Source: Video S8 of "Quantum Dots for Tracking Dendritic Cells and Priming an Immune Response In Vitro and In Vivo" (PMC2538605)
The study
The authors use quantum dots (QDs, bright fluorescent nanoparticles) as labels for mouse dendritic cells (DCs), the immune cells that present antigen to T cells, in culture and in lymph nodes. They also test QDs as antigen carriers.

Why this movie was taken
It is part of the in vivo labelling work. BALB/c mice were injected under the skin of the lower flank with two labels mixed in complete Freund's adjuvant: CFSE, a fluorescent cell dye (green), and QDs (red). About 24 h later the draining lymph nodes were removed, kept in oxygenated medium at 37°C and imaged by two-photon microscopy. No antigen-conjugated QDs or transferred cells are stated for this movie. Each time point combines several z sections. Single panel; the printed clock runs from 00:00 to 37:19, read as min:s, over 121 frames (about 19 s apart). No scale bar is visible in the frames supplied.

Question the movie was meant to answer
What do the labelled cells in the draining node look like, where in them is each label seen, and do they change shape or position over time?

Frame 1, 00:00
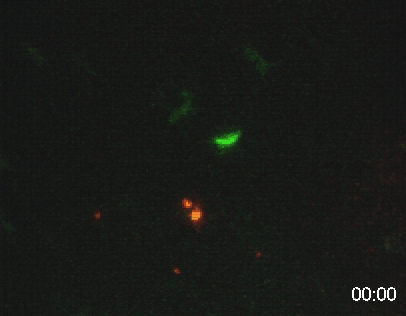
This is a living lymph node that drains the injected flank. Labelled material reaches such a node in two ways: free in the lymph, to be taken up by resident phagocytes, or carried by skin dendritic cells (DCs), which in other work mature under adjuvant and migrate in over about a day using CCR7. CFSE crosses membranes and binds proteins covalently, so it should fill the cell body. QDs cannot cross membranes freely; they are normally endocytosed and concentrated in vesicles. The movie asks whether cells carry both labels, and how they move and reshape. Unlabelled lymphocytes and stroma, which presumably fill the dark space, are invisible here.

At the start, one cell holds much CFSE and is elongated, with a tapered end and a faint fringe that may be thin processes. Several dimmer, irregular CFSE bodies nearby have taken up less dye or lie deeper. The QDs are packed into two bright adjacent clusters plus scattered small spots, as expected of endosomal stores, though no cell outline surrounds them, so an intracellular location is inferred. The brightest CFSE cell shows no evident QDs. The mixed signal in the QD cluster's core follows QD brightness much as in the isolated QD spots, so it is probably spectral bleed-through rather than CFSE. Shape and adjuvant suggest DCs, but macrophages remain possible, and one frame cannot show motility.

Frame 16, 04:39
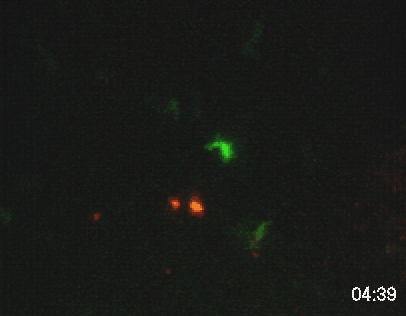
The brightest CFSE cell is actively remodelling its body while hardly travelling. It shortens from its elongated form within the first minute, broadens into changing lobes, and by 04:39 has bent into a hook with a slender arm. Such extension and retraction fits actin-driven probing by a DC, which in other work lets a nearly stationary cell sample many passing T cells; no T cells are visible here to confirm contact.

The two QD clusters, nearly touching at first, gradually draw apart, mainly as the smaller one shifts. They could be vesicle groups within one deforming cell or cargo in two neighbouring cells. Most scattered QD spots barely move.

A second CFSE cell emerges beside one such spot from about 02:29 and becomes elongated, probably rising into the imaged depth. Because the spot was there first, their apposition, with slight mixed signal at the cell's end, does not establish uptake: they may only overlap in projection.

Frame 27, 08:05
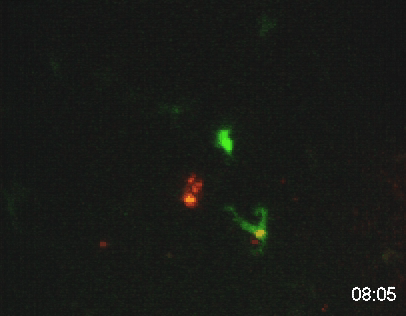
The second CFSE cell now behaves like a dendritic cell carrying QDs. From 05:54 a mixed-label spot lies in its body and brightens, staying there as the cell gathers into a compact form at 06:50, then sends out branching processes, two of them long by 08:05, one curled at its tip. A spot that keeps its place through such reshaping is probably endosomal cargo rather than chance overlap. The cell and spot brighten together, so cargo already inside may have risen into the imaged depth; uptake itself is not shown. A separate QD spot remains at the cell's edge.

The two QD clusters reconverge, merge by 06:50, then spread by 08:05 into a chain of small spots. This favours my one-cell reading: vesicles gathered and redistributed within a deforming, otherwise unlabelled cell.

The brightest CFSE cell retracts its arm, briefly extends short spikes and compacts, still in place. One outlying QD spot drifts steadily, unlike its neighbours, perhaps inside an unseen moving cell.

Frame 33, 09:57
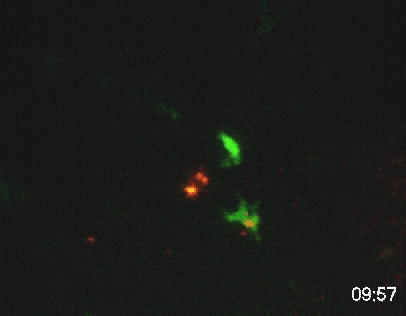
The QD-bearing CFSE cell turns its long arms into a veil and begins to move. Its two branches broaden and join around a small gap by 09:01; the gap then fills, and by 09:57 the cell is stellate, with short pointed processes. Membrane spreading between arms fits the actin-driven veils known from mature DCs, though stacked sections could also make separate folds appear joined. The mixed-label spot stays in the body and shifts with it by a little over half a body width, while autofluorescent tissue at the edge of the field hardly moves, so this is cell displacement rather than tissue drift. The QD spot at the cell's edge shifts the same way, but its distance from the mixed spot grows slightly, so attachment to this cell is possible but not shown.

The QD chain gathers again into a large and a small cluster. The small one draws out a pointed tail at 09:19, then resolves into two spots, consistent with vesicles moving along a process of an unlabelled cell.

The brightest CFSE cell moves toward the QD-bearing cell while elongating and spreading a faint lamella from one end, so it is creeping as well as reshaping. The outlying QD spot turns back on its earlier course.

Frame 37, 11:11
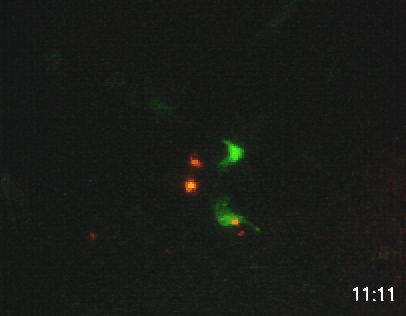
The QD-bearing CFSE cell exchanges its stellate form for a polarised one and keeps shifting its body. Its short points withdraw by 10:34, a broad, dim veil spreads from one end, and the opposite process stretches into a thin tail whose tip stays nearly in place. This suggests actin-driven protrusion at the front while the rear still adheres; with the shift before 09:57 it begins to look like travel, though one more minute cannot exclude probing. The mixed-label spot moves with the body, strengthening the case for internal cargo. The edge QD spot lags and ends on the mixed spot's other side, which argues against its attachment to this cell.

The brightest CFSE cell bends into a crescent with two tapering arms, perhaps around an unseen neighbour.

The smaller QD cluster strings out by 10:34, then gathers farther from the larger one, which barely moves. Vesicles moving along a process of one cell would fit, but two neighbouring cells remain possible.

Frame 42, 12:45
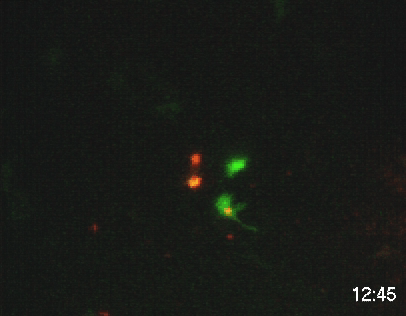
The QD-bearing CFSE cell keeps its polarity a little longer, then changes direction of probing. Its body moves away from the tail tip, which hardly shifts, so the tail is drawn longer and thinner, as if the rear were still anchored. The leading veil narrows to a point by 11:49 and then withdraws into a rounded lobe, while a new side branch appears at 12:26 and thickens. The mixed-label spot moves with the body, supporting internal cargo. The "edge" QD spot instead hardly moves after 11:30 and separates clearly from the cell, about a body width from the mixed spot by 12:45, so it was probably never part of this cell.

The brightest CFSE cell withdraws one arm, straightens by 12:07 and compacts, its body shifting slightly toward the QD-bearing cell without visible contact.

In the smaller QD cluster, spots string out at 11:30, one group detaches by 11:49, and all regather by 12:45 beside the steadier larger cluster. Such a rapid round trip fits vesicles carried in an unseen process that extends and retracts, or transported along it.

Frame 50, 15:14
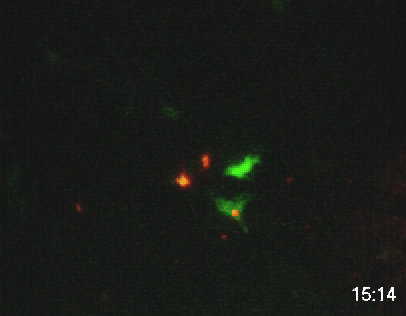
The QD-bearing CFSE cell interrupts its advance and turns its protrusive activity elsewhere. It withdraws the side branch and gathers into a compact body by 13:41, sends a lobe toward the brightest CFSE cell at 13:59, then spreads into a dim, two-horned fan by 14:55, without visible contact. Its body moves back toward the tail, which shortens and briefly thickens, as if its contents were being drawn in. The retreat is less than half a body width, against about one and a half covered since 08:05, so it looks like a pause for probing rather than the end of the cell's travel. The mixed-label spot stays at the base of the tail throughout, as expected of endosomal cargo held near the cell centre.

The brightest CFSE cell roughens, then stretches by 14:18 into a body with two pointed ends, still nearly in place.

The smaller QD cluster swings around the larger one, splits into two spots at 14:55 and regathers, leaving the pair farther apart. Separate neighbouring cells remain as plausible as one deforming cell. The outlying QD spot travels faster after 13:59, consistent with cargo in an unseen moving cell.

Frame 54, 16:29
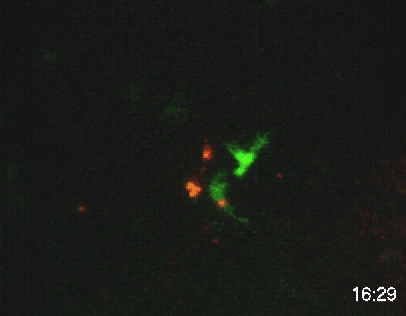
The QD-bearing CFSE cell resolves two competing protrusions into one front and resumes its travel. Its two horns persist at 15:33, but by 15:51 the one facing the brightest CFSE cell is withdrawing, while the other widens as the body moves into it. In other work, DCs at a branch of a lymph-node stromal scaffold often extend along both tracks before retracting one protrusion (PMC3556784); the stroma is invisible here, so that cause is a guess. By 16:29 the cell is a crescent trailing a long, thin tail whose tip has shifted little, probably because the rear still adheres. The mixed-label spot advances with the body at the tail's base, like internal cargo, by about two thirds of a body width since 15:14.

The brightest CFSE cell instead protrudes without travelling: by 16:10 it has two dim arms pointing away from its neighbour, which then broaden, probably through actin-driven extension.

The larger QD cluster, previously the steadier one, now moves toward the advancing cell, separating off a spot at 16:10 and regathering, but a dark gap remains. A faint QD spot between the clusters at 16:29 permits a shared process but does not show one.

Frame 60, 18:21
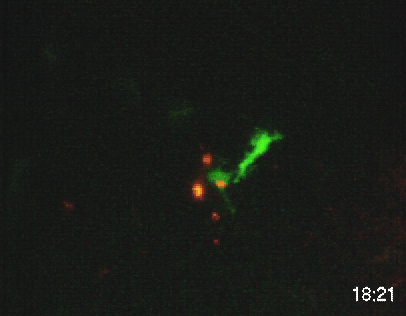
The brightest CFSE cell now does what its neighbour did earlier, settling on one of two competing arms and moving into it. One arm extends a thin tip by 17:06 while the other shrinks after 17:25. By 18:21 most of the dye-filled body lies in the winning arm behind a ragged front, trailing a narrow rear. Actin-driven protrusion with a still-adherent rear would explain this, so my 16:29 "without travelling" no longer holds.

The QD-bearing CFSE cell keeps advancing and broadens toward that rear, so the two cells meet or overlap at 17:43–18:02, before a narrow gap reopens by 18:21. Projection prevents calling this true contact, and no label visibly passes between them. Its tail tip finally follows, suggesting weakening rear adhesion; the mixed-label spot still rides at the tail's base.

The larger QD cluster compacts, while the smaller strings out, regathers and moves closer, without showing a shared cell. A separate QD spot brightens as it approaches the tail, perhaps rising into the imaged depth.

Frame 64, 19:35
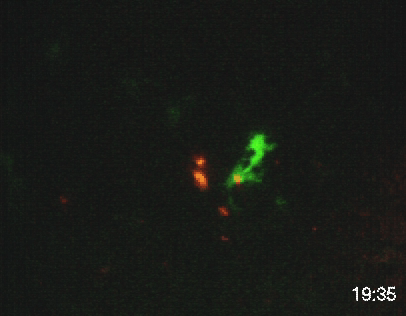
The QD-bearing CFSE cell commits its body to the side facing its neighbour and slides along that cell's rear. By 18:39 it has bridged the gap with a lobe while raising a second horn toward the smaller QD cluster. The lobe widens, the horn is withdrawn by 19:17, and the cells stay joined or overlapped through 19:35. This outlasts the earlier meeting, making real contact more plausible, though stacked sections could still superimpose them. The dim and bright CFSE regions stay distinct, and no label transfer is evident.

The mixed-label spot moves ahead of the tail's base into the body, probably as contents flow forward. The faint, curved tail ends close to where its tip had moved by 18:21, so the rear slipped then but is held again now.

The brightest CFSE cell gathers into a rounded front with a shorter spike and a thinner rear, its advance stalled. The QD clusters draw nearly together again, still without revealing whether one cell holds both. A faint CFSE body appears nearby, probably entering the imaged depth.

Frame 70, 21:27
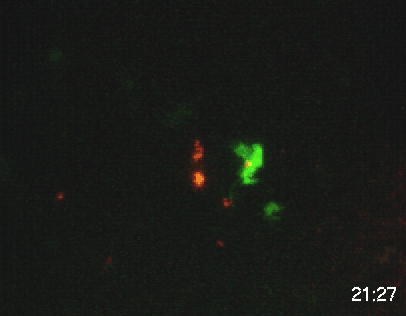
The QD-bearing CFSE cell climbs along its brighter neighbour instead of separating from it. Its fan narrows by 20:13, its body then slides up the neighbour's flank, and from 21:09 it pushes out a dim lobe that broadens beyond their shared edge by 21:27. Nearly two more minutes of close apposition make adhesive contact more likely, though overlap in depth remains possible. The brighter CFSE cell shortens at its front, while strong CFSE now reaches a hooked base beyond the mixed-label spot. Probably its rear has extended past the dimmer cell; superimposed CFSE or dye exchange cannot be excluded. The mixed-label spot travels with the dimmer cell and now lies at the junction, so its owner is less certain.

From 20:13 the thin tail ends at the separate QD spot, which may be held at its tip or mark its anchorage.

The newly appeared CFSE cell brightens, stretches by 20:31 and compacts again, showing similar probing without evident QD cargo. The smaller QD cluster strings out away from the larger, steadier one.

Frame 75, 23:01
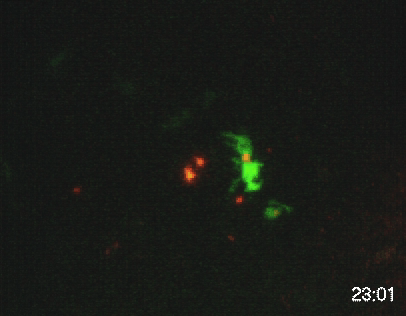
The QD-bearing CFSE cell slides off its brighter neighbour's flank, leaving the two nearly end to end. Its lobe spreads into a ruffled fan, then narrows by 23:01 into a swept, pointed process, while the brighter cell withdraws its upper end and compacts over its hooked base. Actin-driven protrusion on one side and contraction on the other would explain this, with a junction that has not yet let go. The mixed-label spot follows the dimmer cell and loses much of its CFSE overlap, so that cell again looks like its owner.

The separate QD spot crosses to the other side of the thin tail's tip and lies apart from it by 23:01, weakening my 21:27 idea that it was held there or marked an anchorage.

The third CFSE cell shows a faint mixed-label spot from 21:46, which stays with it while it grows a slender, arched arm. This corrects "without evident QD cargo", although uptake itself was not seen.

The smaller QD cluster draws in its string and rejoins the larger one, which spreads briefly; a shared cell remains unproven.

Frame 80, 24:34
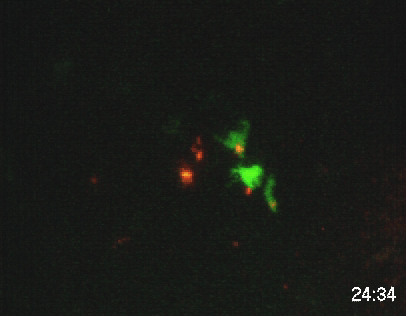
The QD-bearing CFSE cell pulls away from its brighter neighbour, drawing out their junction without breaking it. Its swept process folds back into a fan by 23:38, the join thins to a dim neck at 23:57–24:15, and by 24:34 only a faint strand spans the gap as two horns form on the cell's far side. Protrusion away from a weakening but still attached adhesion would explain this. The mixed-label spot leaves with the cell, at its trailing end, confirming that cell as the likelier owner.

The thin tail stays with the brighter cell until it fades after 23:57, so my attribution of it to the dimmer cell, at least since their overlap, is doubtful. The brighter cell draws in its hooked base and compacts. The separate QD spot reaches that base by 23:38 and remains, suggesting attachment but not proving uptake.

The third CFSE cell retracts its arched arm, then stretches toward the brighter cell from 24:15, its mixed-label spot at the opposite end.

The smaller QD cluster elongates, then breaks into a chain, while the larger stays compact; the outlying spot keeps drifting.

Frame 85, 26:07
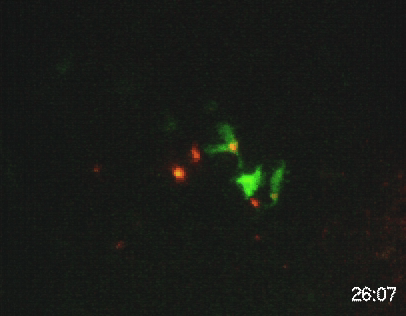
The QD-bearing CFSE cell stays tied to its brighter neighbour as it remodels. The faint strand across the gap persists and is a distinct thread by 26:07, running from the mixed-label spot to the brighter cell. It is probably a retraction fibre or thin membrane tether, though either cell could own it. Beyond it the dimmer cell spreads and then splits into two arms that meet at the spot, one reaching toward the smaller QD cluster without touching it.

The third CFSE cell briefly meets or overlaps the brighter cell at 24:53–25:11 while shooting a slender arm away from it. By 26:07 the arm has shortened and thickened, with its mixed-label spot still near the rear.

The brighter cell draws in its fringe and becomes triangular. The QD spot at its base splits at 25:11–25:30, regathers and separates slightly, weakening the case for attachment. The third cell's foot curls toward it, but no uptake is visible.

The smaller QD chain recompacts by 25:11.

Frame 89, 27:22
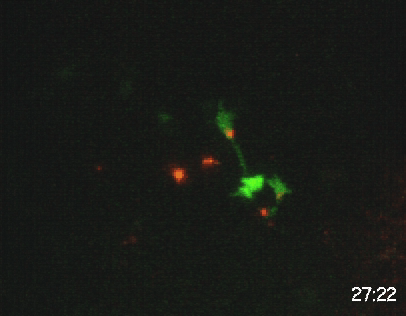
The QD-bearing CFSE cell resolves its two arms into one front and pulls away from its brighter neighbour, spinning out the strand between them. The arm facing the smaller QD cluster is mostly withdrawn by 26:26 and gone by 26:45; the body then narrows and advances, with a fine tip ahead by 27:22. The strand lengthens and straightens without breaking, and the cell's rear tapers into it at the mixed-label spot. That favours a retraction fibre of this cell, held by adhesion near its neighbour, though the neighbour could still own it.

The brighter cell retracts its upper horn and extends a spike on the side away from the third cell. The third cell shortens and arches and by 26:45 meets or overlaps the brighter cell again, staying joined through 27:22, while its foot curls to the separate QD spot. That spot has left the brighter cell's base, further weakening attachment there; uptake by the foot is not shown. Another QD spot steadily approaches them, probably the one the QD-bearing cell left behind by 12:45; its independent course suggests an unlabelled moving carrier.

The smaller QD cluster elongates and moves away from the steady larger one, which fits separate cells somewhat better.

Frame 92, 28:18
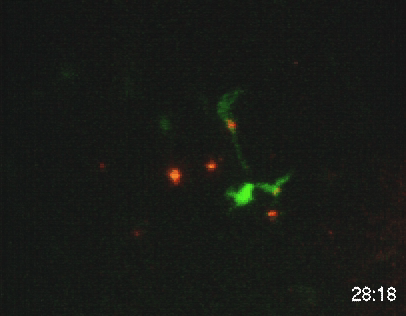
The third CFSE cell swaps its foothold: its contact with the brightest cell, in place since 26:45, narrows into a bridge by 27:41, it raises a new arm on the far side by 27:59, and withdraws the curled foot by 28:18. The bridge thins but is still unbroken at 28:18, so the two cells have been joined for about a minute and a half; contact is plausible though still projected. Its mixed-label spot stays at the branch point, as expected of endosomal cargo near the cell centre. The separate QD spot stays behind when the foot leaves, apparently joined by the fainter approaching spot, which argues against uptake or firm capture by the foot.

The QD-bearing CFSE cell creeps on, narrows, then bends its front into a hook, probably redirecting actin-driven protrusion. Its strand ends at nearly the same place while the brighter neighbour shifts away, opening a small gap by 28:18. That favours a retraction fibre of the dimmer cell, perhaps anchored to unlabelled stroma rather than to the neighbour, although its end may simply be too faint to see.

The smaller QD cluster rounds up; the larger hardly moves.

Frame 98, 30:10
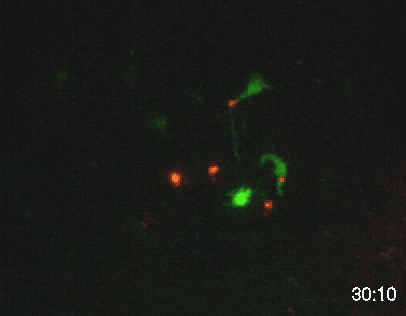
The QD-bearing CFSE cell turns and pours its body into the redirected front. Its hook straightens by 28:55, a long neck forms, CFSE collects at the far end from 29:14, and a pointed fan spreads by 30:10. The mixed-label spot lags at the bend between neck and strand, stretching at 29:51 and then regathering, so this cargo now sits at the rear rather than the cell centre. The strand dims as its far end shifts away from the brightest cell, strengthening the case for a retraction fibre of the QD-bearing cell, perhaps slowly losing its anchorage.

The third CFSE cell drops its bridge by 28:37 and again extends a foot toward the separate QD spot, nearly touching it by 29:33. The foot withdraws without capturing it, while the opposite end swells and arches back toward its neighbours, consistent with probing. The brightest cell retracts its spikes and rounds up.

The smaller QD cluster briefly sheds a spot; the larger stays put.

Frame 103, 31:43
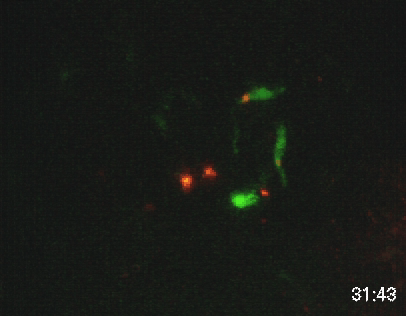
The QD-bearing CFSE cell now draws up its rear, completing the step begun when its body flowed into the new front. The neck shortens from 30:47, the front swings over by 31:06, and by 31:43 the cell is a compact spindle with a fine leading point. Its mixed-label spot follows the body, as expected of internal cargo pulled along by rear contraction, probably actomyosin-driven. The strand stays nearly in place, fades and no longer visibly joins the cell, so the retraction fibre has probably detached or thinned below detection.

The third CFSE cell abandons its arch, spreads several points at 30:29, then repolarises into a straight spindle. Its body and mixed-label spot move away from the brightest cell, trailing a thin tail: displacement, not only probing.

The brightest cell extends a forked lobe toward the separate QD spot, which also approaches; uptake is not shown. The fainter spot stays behind, so they were not firmly joined.

The larger QD cluster, recently stationary, spreads and shifts toward the smaller by 30:47, again leaving one or two carrier cells possible.

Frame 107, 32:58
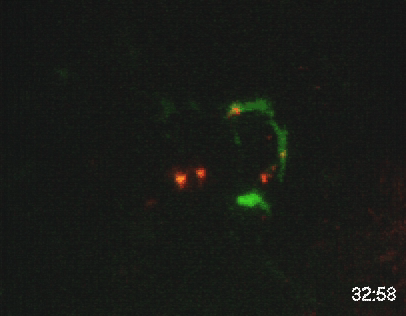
The QD-bearing CFSE cell and the third CFSE cell reach toward each other and meet, at least in projection. The third cell bends its leading end toward its neighbour by 32:02 and lengthens it into a slender arm; the QD-bearing cell blunts its old point, then turns a lobe down to the arm by 32:39. By 32:58 they form a continuous arch, probably through actin-driven protrusion from both sides. Their mixed-label spots stay far apart, so no QD transfer is evident, and stacked sections could mimic contact.

The QD-bearing cell's rear, with its spot, moves back toward the strand, which almost reaches it at 32:21. The 31:43 retraction fibre may therefore have thinned below detection rather than detached.

The brightest cell touches or overlaps the separate QD spot at 32:02, then withdraws that lobe and extends a spike elsewhere. The spot leaves, splits by 32:39 and strings toward the third cell's tail, arguing against capture by the brightest cell and suggesting separate vesicles in an unlabelled carrier.

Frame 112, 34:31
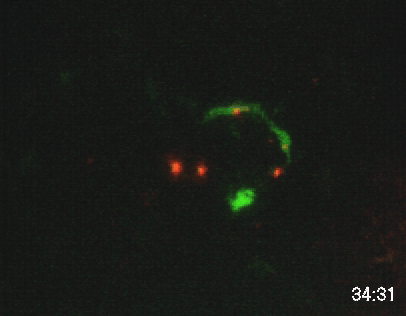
The QD-bearing CFSE cell reverses its polarity without giving up its link to the third CFSE cell. By 33:17 it draws its body back around the mixed-label spot, then extends a dim front on the side away from its partner, drawn out into a slender arm by 34:31. The spot hardly moves, so it passes from the rear end to mid-cell as the body flows past it, as endosomes held near a stable cell centre would.

The bridge thins to a thread at 33:35, looks interrupted at 34:13, then thickens again as the third cell, after gathering into a wedge, stretches back along it. That pattern favours a lasting adhesion or tether, though stacked sections could still mimic one; the QD spots stay separate.

The strung-out QD spot regathers by 33:17 and follows the third cell's shortening tail without overlapping it, so uptake is not shown. The brightest cell withdraws its spike and raises a folded rim that closes up by 34:31, probably a membrane ruffle. The QD clusters move slightly apart, while the old strand fades further.

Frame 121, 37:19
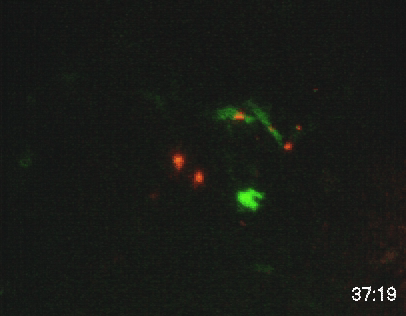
The QD-bearing CFSE cell and the third CFSE cell part and then touch or overlap again, so their contact looks repeated and brief. By 35:27 a gap has opened while the QD-bearing cell stretches into a two-pointed spindle, which weakens my 34:31 idea of a lasting tether. Each cell then turns a dim protrusion toward the other and they rejoin by 36:05, part again at 36:42 and meet once more by 37:01; by 37:19 the first has withdrawn its far arm and the third lies against it as a straight spindle. Each mixed-label spot stays with its cell, as endosomal cargo would.

The separate QD spot meets the third cell's tail from 35:27, strings out beside it at 36:23, then splits, one part remaining at the tail tip. Attachment is possible, but vesicles in an unlabelled carrier fit equally well.

The brightest CFSE cell opens a notch, perhaps around an unseen neighbour, and holds its place without QDs. The QD clusters stay separate and lack CFSE outlines. Over the movie, the labelled cells both probe and travel: the QD-bearing cell went about five body widths between 06:50 and 29:51 and the third about three since 21:46, while background tissue moved less than half a body width. Neither QD uptake nor transfer is shown.

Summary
This draining node holds cells loaded with CFSE, QDs or both, about a day after injection under adjuvant. CFSE fills cell bodies, whereas QDs stay in compact spots, as expected of endocytosed cargo. At 00:00 the brightest CFSE cell has no evident QDs, and two QD clusters lack a CFSE outline. A second CFSE cell appears from 02:29 and carries a mixed-label spot from 05:54. A third appears by 19:35, with a fainter spot from 21:46. These two probably entered the imaged depth already loaded.

All three cells repeatedly extend, branch, spread veils and retract, probably by actin-driven protrusion and actomyosin contraction, and they also travel. The QD-bearing cell is moving by 09:57, pauses around 13:59, advances again at 15:51–18:21, then slides past the brightest CFSE cell. By 24:34 only a thin strand joins the two, and it no longer reaches the brightest cell at 28:18. The QD-bearing cell meets the third cell at 32:58 and again at 36:05. The QD clusters repeatedly string out and regather. Such behaviour fits DCs migrating and sampling their surroundings, but no T cells are visible to confirm it.

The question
The movie answers most of this. It shows clearly that labelled cells change shape within tens of seconds to minutes: the QD-bearing cell is tailed at 12:45, hooked at 28:18 and compact at 37:19. Position changes too. The QD-bearing cell goes about five body widths between 06:50 and 29:51, along a fairly direct path with small reversals; the third goes about three widths from 21:46 to the end; and the brightest moves about two widths the opposite way. Background tissue shifts less than half a width over the whole movie, mostly before 09:57, so this is not drift. No scale is given, so true speeds cannot be stated. CFSE fills bodies and processes; QDs form discrete spots, within two CFSE cells (28:18, 37:19) and outside any CFSE outline (all frames shown). The mixed signal in the QD clusters follows QD brightness as in isolated spots, so it does not show CFSE there. Some isolated QD spots also travel several body widths, probably inside moving cells without detectable CFSE. The brightest cell never clearly owns QDs; the spot over it at 21:27 left with its neighbour. The movie does not establish cell identity, uptake, transfer, exact depth, or whether the two QD clusters share a cell.

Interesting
1. QD cargo holds near a cell centre while the body reverses around it (33:17–34:31), although it lagged at the rear around 30:10. Endosomes may be tethered near the centrosome. Moderately sure. Test: image lysosome and centrosome markers, with and without microtubule disruption.

2. The QD-bearing cell trails a long strand whose far end moves little (26:07–28:18), and its rear later moves back toward it (32:21). It could be a retraction fibre, perhaps anchored to stroma; in other work DCs spread and migrate along lymph-node stromal scaffolds (PMC3556784). Moderately sure it belongs to this cell; unsure of the anchor. Test: label membranes and the stromal network, and block integrins or the podoplanin receptor CLEC-2.

3. CFSE cells meet repeatedly (18:39–24:15, 26:45–28:18, 32:58–37:19) without visible QD transfer. This could be DC–DC adhesion or information exchange, shared stromal tracks, or chance crowding and overlap in depth. Fairly unsure. Test: track many cells in full 3D, compare meeting times with randomised tracks, and label the two cell groups differently to detect membrane exchange.

